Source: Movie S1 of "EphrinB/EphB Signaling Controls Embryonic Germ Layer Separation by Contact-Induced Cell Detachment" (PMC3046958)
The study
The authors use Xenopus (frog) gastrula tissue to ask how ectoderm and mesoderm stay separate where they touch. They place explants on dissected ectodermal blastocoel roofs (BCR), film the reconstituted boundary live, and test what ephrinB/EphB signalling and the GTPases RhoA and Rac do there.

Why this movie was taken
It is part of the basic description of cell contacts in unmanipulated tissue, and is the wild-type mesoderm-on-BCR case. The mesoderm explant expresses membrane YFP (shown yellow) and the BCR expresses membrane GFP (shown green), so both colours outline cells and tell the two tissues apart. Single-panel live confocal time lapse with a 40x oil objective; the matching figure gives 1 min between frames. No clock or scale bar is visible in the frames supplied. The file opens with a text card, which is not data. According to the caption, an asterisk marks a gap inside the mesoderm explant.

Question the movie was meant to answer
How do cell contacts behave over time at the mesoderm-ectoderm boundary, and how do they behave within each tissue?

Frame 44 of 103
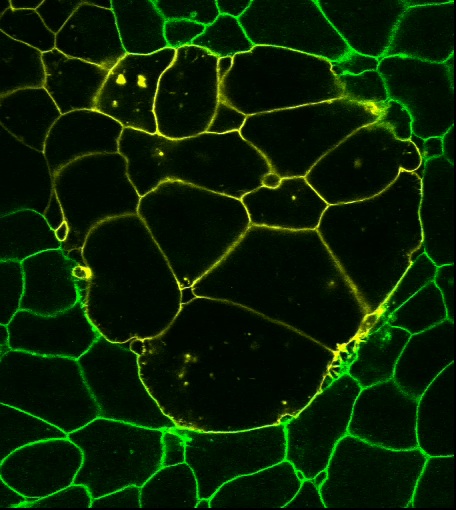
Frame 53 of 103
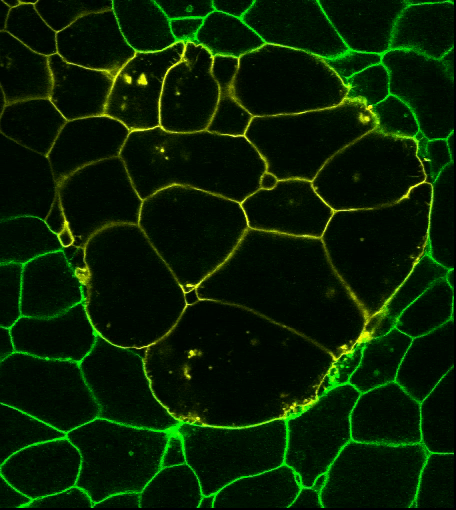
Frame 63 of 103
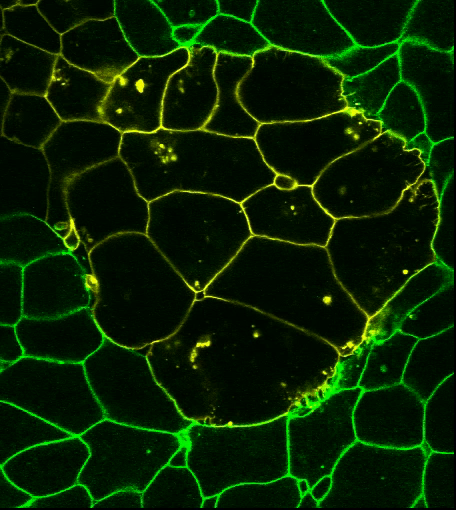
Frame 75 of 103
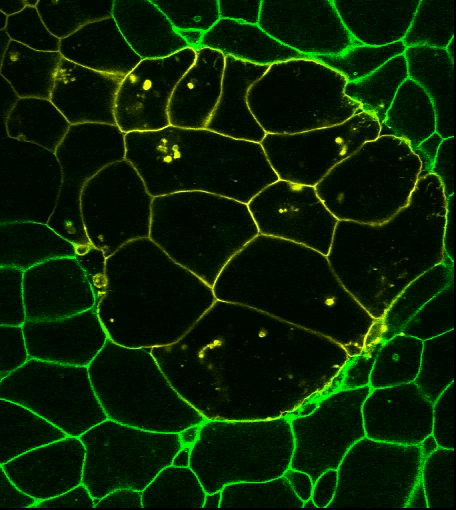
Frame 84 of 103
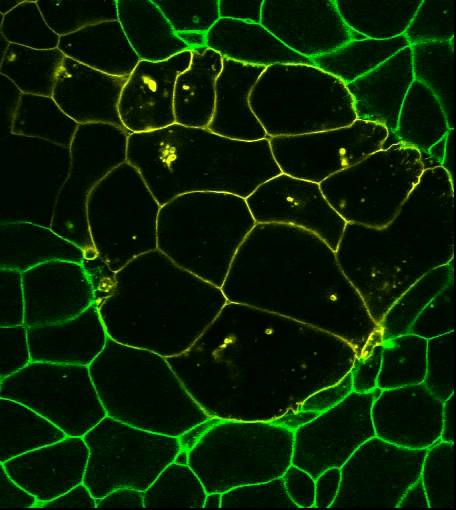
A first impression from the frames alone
Inward YFP threads recur beneath border membranes, with and without blebs. Seen: fine YFP threads point into the cytoplasm under rounded lobes, under flattened fronts, and as short bristles under smooth, closely apposed border (about frames 76-97). They are scarce at contacts inside the mesoderm. Their presence without a lobe argues against simple debris from bleb collapse. Inference: they could be tubular invaginations, a folded membrane reserve, inward tethers pulled by the cortex, or ectoderm fingers pushed into mesoderm. The last option would make the border an interdigitated contact.

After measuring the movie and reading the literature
Three border cells fold their own membrane inward
At one site where frog mesoderm touches ectoderm, fine threads of the mesoderm cells' own membrane point inward from the border; the 101 measured carry no detectable ectoderm membrane, so they are probably folds or tubes and not fingers from the neighbour.

Limits first. Tube, fold and surface wrinkle cannot be told apart in a single optical plane, the cause is untested, and the finding rests on three neighbouring cells in one explant.

Where a mesoderm explant meets ectoderm, the paper describes cells that touch, let go and touch again. The first reader noticed fine yellow threads on the inner side of that border. They are real. Close views show thin, often oblique threads beneath lobes, flat fronts and smooth border in the three named cells. In frames 76-97 a ridge detector found perpendicular objects in 20 of 22 frames, 2.38 per 1000 pixels, against 0.13 at contacts inside the mesoderm. Before frame 63 the count cannot be told from clutter: in frames 41-62 tangential objects outnumber perpendicular ones, 32 to 14. Over the whole border the two directions are nearly equal, so I make no claim beyond this site.

The decisive test is colour. Ectoderm fingers pushed into mesoderm should carry green membrane. The 101 detected objects have the same green-to-red ratio as mesoderm-only structures, while the apposed border shows a clear green excess. Interdigitation is very unlikely.

What remains is the cell's own membrane. In the wedge cell, threads join sharply focused border, which favours inward folds or tubes. Overlap between successive frames is 10% against 2% by chance, suggesting turnover within a minute, though missed detections lower that figure too. Against this reading, the richest cluster, frames 77-83, lies under blurred, sloping border and could be surface wrinkles; the authors' caption mentions wrinkles at retraction sites. Thread density showed no relation to edge advance or retreat (rho 0.04, p 0.78, 52 frames), so a link to blebbing is not shown.

It repeated in none of the five other movies opened. Ectoderm on ectoderm, same labels, is near its interior level (one bin higher). The remaining movies use another label, and the S3 control itself shows no threads, so the knockdowns are silent.

Figure 1, made from this movie, marks outward protrusions and fibres, not inward threads; Figures 2-9 and S1-S7 were not opened. The nearest opened paper shows inward membrane tubes at the base of blebs in cultured cells; related tubes occur in fly epithelium and worm embryos with a weak cortex. Only the tissue-border setting is left as new. A z-stack with extracellular dye would settle the shape, and actin or microtubule markers would address the cause.

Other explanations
(1) Surface wrinkles or microvilli on sloping membrane cut at a grazing angle: about 27%. FOR: the movie caption reports wrinkles at retraction sites; the frame 77-83 cluster, which supplies the highest counts, lies under blurred, oblique border and is partly detached from it. AGAINST: wedge threads join sharp border. A z-stack is needed.
(2) Ectoderm fingers pushed into mesoderm: about 3%. AGAINST: no GFP excess in 101 objects v +0.54 at the border. A finger below detection remains possible.
(3) Debris or endosomes from bleb collapse: about 4%. AGAINST: elongated, border-joined, present under smooth border by eye.
(4) Retraction fibres in this plane, or codec noise, for the clear examples: about 1% together. True bridges are seen outside the cell in the bottom-right gap (frames 34-48).
(5) As a cause within the best explanation: motor pulling through a weakened cortex, as in C. elegans, untested.

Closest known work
Nearest: PMC13213987 (opened passages). Blebbing cultured cells form tubular inward plasma-membrane invaginations at the bleb base during expansion; its introduction also cites zebrafish germ cells whose invaginations supply bleb membrane. Same: thin inward extensions of own membrane in blebbing cells. Different: single cells, tied to bleb expansion, EM-proved. Left as new here: only the setting, a mesoderm cell at a repulsive ectoderm border, and (by eye) presence without a lobe.
PMC3753550 (opened): fly cellularisation; tubular endocytic invaginations accompany flattening of the apical surface. Different: free apical surface, dye and Rab5 shown.
PMC2924899 (opened): C. elegans; weak cortex lets pulling forces draw membrane threads inward, median 1.73 um, 1.77 s. Different: directed at centrosomes.
PMC5589415 (opened): Xenopus gastrula endoderm; ephrinB1-dependent macropinocytosis and trans-endocytosis at trailing edges. Different: vesicles, and between endoderm cells.
PMC5537356 (opened passages): says single ectoderm cells bleb and mesoderm cells do not; no threads found with the words searched.
PMC6781437, PMC5836524 (abstracts only): Eph/ephrin trogocytosis and trans-endocytosis; would predict neighbour material, not seen in the threads.

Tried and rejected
Ectoderm-finger reading: rejected by colour. Whole-border index: not specific, perpendicular and tangential about equal. Early window 41-62: not separable from clutter (14 v 32). Coupling to edge motion: none found, with no positive control, so a weak null. S3 v S4/S5: unusable. Runs 24 and 33 failed for code reasons. Segmentation dropped one bottom mesoderm cell at frame 82 in the checked overlay; border pixels were afterwards required to have GFP next to them. Not done: per-cell counts, lobe v no-lobe counts, ectoderm-side counts.

